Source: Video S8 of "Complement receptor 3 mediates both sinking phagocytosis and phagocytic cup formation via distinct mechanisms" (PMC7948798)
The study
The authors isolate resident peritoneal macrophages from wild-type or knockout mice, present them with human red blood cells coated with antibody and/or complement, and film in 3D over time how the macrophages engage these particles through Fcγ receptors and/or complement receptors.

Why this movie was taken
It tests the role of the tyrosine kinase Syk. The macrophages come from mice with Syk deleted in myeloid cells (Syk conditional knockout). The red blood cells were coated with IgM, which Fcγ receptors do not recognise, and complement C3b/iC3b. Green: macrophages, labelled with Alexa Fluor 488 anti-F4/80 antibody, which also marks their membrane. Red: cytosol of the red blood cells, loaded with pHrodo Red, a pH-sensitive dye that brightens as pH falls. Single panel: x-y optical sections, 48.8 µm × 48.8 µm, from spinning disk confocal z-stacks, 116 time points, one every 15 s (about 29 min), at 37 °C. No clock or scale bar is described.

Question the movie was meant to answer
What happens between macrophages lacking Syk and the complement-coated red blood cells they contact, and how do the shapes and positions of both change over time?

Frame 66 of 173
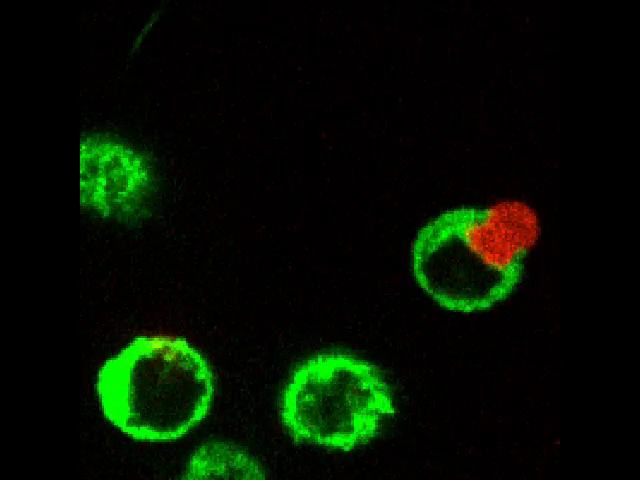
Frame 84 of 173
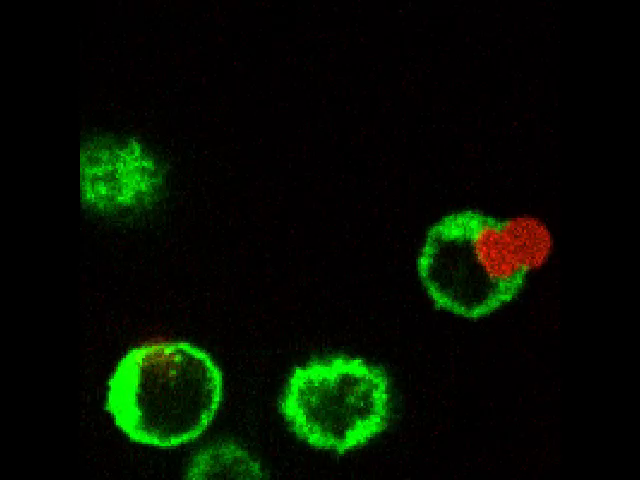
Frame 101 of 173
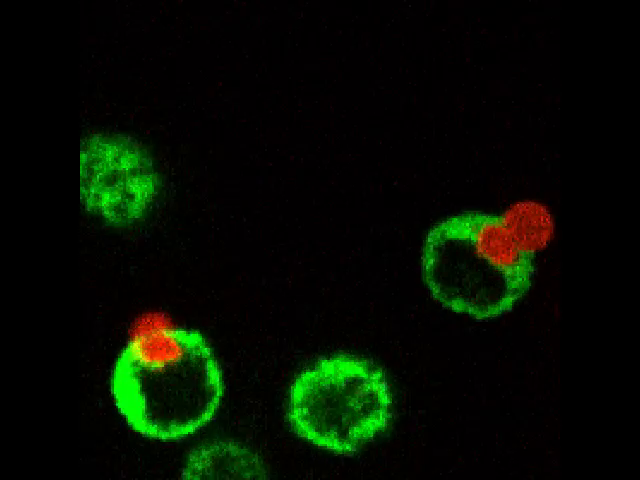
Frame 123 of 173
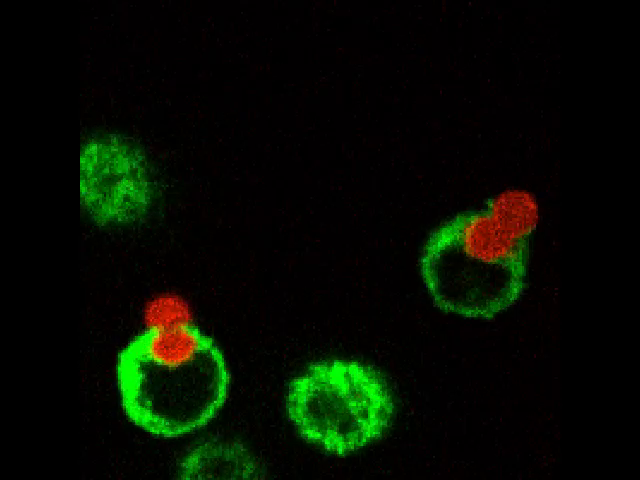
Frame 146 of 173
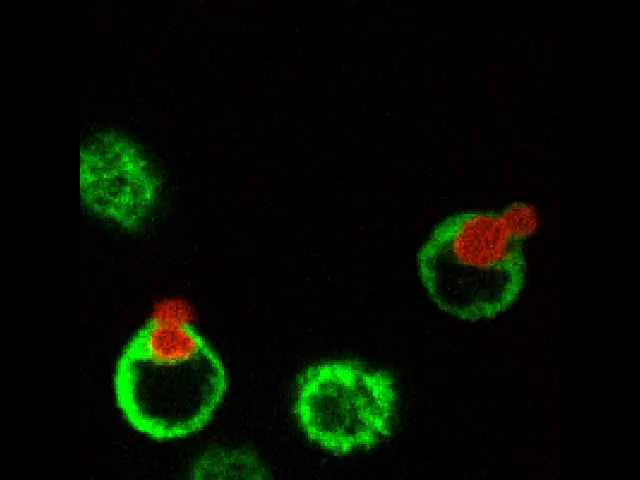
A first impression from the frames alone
Two macrophages independently hold a long-lived hourglass with the waist at the cell surface. Both cells form a bilobed prey with F4/80-rich shoulders at the neck, level with the macrophage contour, and the shape lasts for many minutes. Occurring twice and at the same level, it argues for a contractile or tightly adhesive ring at the cup rim rather than chance red cell deformation. Holding the waist without closure suggests that constriction can be uncoupled from rim advance when Syk is absent. Red cells squeezed by phagocytes are known, but the persistence and the Syk independence of the squeeze deserve a test.

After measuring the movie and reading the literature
Red cells squeezed to hourglasses while sinking in
In this movie two of two prey-holding immune cells lacking Syk pinch a complement-coated red cell into an hourglass, and one of the two draws it fully inside, which is the very event the source paper describes and draws.

What cannot be tested comes first: nothing in this movie labels actin, myosin or CR3, and no inhibitor or fixed-cell control was filmed, so the proposed contractile ring is neither shown nor excluded.

What is seen: in 2 of 2 prey-holding Syk-null macrophages, a complement-coated red cell takes an hourglass shape. The file holds 116 true time points. In the right cell the waist passes the criterion at 34 of 39 time points over about 9.5 minutes. Its neck narrows from 3.85 to 2.27 µm while the outer lobe shrinks and its share of the area falls from 0.57 to 0.30. The prey then ends inside the cell. In the left cell the waist passes at 27 of 37 time points over about 9 minutes; its neck narrows only from 3.39 to 2.88 µm, and the outer lobe does not drain before filming stops. So holding without closure fits 1 of 2 cells, and that one is cut off by the end of the movie.

The first reader's timing idea has partial support. On the right, the outer tip is mostly bare (0-21% covered) while the neck narrows, and coverage jumps to 85% only at frame 153. My first draft had said the opposite, and I withdraw it. The F4/80-rich shoulders are not confirmed: the right neck is at 0.71 of the rim, and the left cell is saturated.

Among five other movies opened, one gives a clear waist: S11, from macrophages lacking both ITAM adaptors. S9, the same genotype and prey as here, shows only a shallow indentation and fails the criterion, which speaks against a waist in every sinking event. S7, S3 and S4 show none by eye.

The source paper already reports the finding. It names Video S8 for red cells squeezed through a narrow orifice into hourglass shapes, prints these two cells as Fig. 5A, shows similar shapes in Figs 7 and 8, shows no uptake without CR3 in Fig. 9, and draws the waist in Fig. 12. The commentary repeats it. Syk independence is the authors' own conclusion.

What remains new is small: neck and coverage numbers from two cells, suggesting that squeezing comes before the membrane covers the tip. Whether the neck is made by active squeezing or by adhesion against a stiff cortex is untested; the authors say they did not explore the mechanism. Active squeezing is known for antibody-coated gel beads.

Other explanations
1. Contractile ring at the rim, with constriction uncoupled from rim advance (first reader): ring itself untested. The timing partly favours the uncoupling: in the right cell most narrowing and drainage occur while the outer tip is 0-21% covered, and coverage jumps only at about frame 153; in the left cell the neck narrows slowly with a bare tip. Against 'held without closure': 1 of 2 proceeds to entry. About 25% for a real uncoupling of constriction from rim advance; my coverage measure sees only the distal half of the outer lobe in one plane.
2. Passive adhesive wrapping against a stiff cortex, as cause of the neck: open, about 35%.
3. Active actin or myosin squeezing, as cause of the neck: about 55%, by analogy with antibody-coated gel targets (PMC8585483); untested here.
(2 and 3 concern cause; 1 concerns timing, so they overlap.)
4. Two touching red cells: about 3%. In the right cell one lobe drains into the other.
5. Focus artefact: about 3% for the right waist; likely contributes to the left lobe swings and to the late fall of red area on the right (33.9 µm² at frame 144 to 20.7 at 171).

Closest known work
PMC7948798 (source, opened) is the nearest: same two cells, same hourglass, same orifice, same Syk independence. Left as new: only the neck, lobe and coverage numbers from 2 cells. 
PMC8191298 (commentary, opened): red cells 'squeezing through narrow orifices in the membrane, contorting into hourglass shapes' after Syk deletion. 
PMC8585483 (opened): IgG-coated gel beads constricted by actin teeth and myosin II, stalled dumbbell targets; cites Walbaum et al. for strong constriction in complement uptake. Differs in receptor and target. 
PMC12716991 (not opened, search abstract only): target cortical tension and trogocytosis; a lead.

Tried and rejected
My first draft said the right rim advances as the neck closes, citing green/rim around the outer lobe of 0.05 to 0.50. The tip measure shows coverage is late, so I withdrew it. I also wrote that the left neck stays constant; it narrows about 0.5 µm. 
Principal-axis width profile: noisy for round prey, first left box cropped; replaced by minimum chord with lobe ratio. The a check chord sits nearer the tip at early frames, so I use it only for S11 and the late right cell. S11 was scaled at 25.1 instead of 26.3 µm, so widths read 5% low; ratios unaffected. A check misplaces the chord at a few points (right 86, 104; left 126, 131). 
F4/80 neck enrichment: not found on the right, unreliable on the left. S3 and S7 are 3D surface renderings and S4 an extended-focus view, all judged by eye, so absence there is weak. CR3-null and S10, S12-S15 movies were not opened.

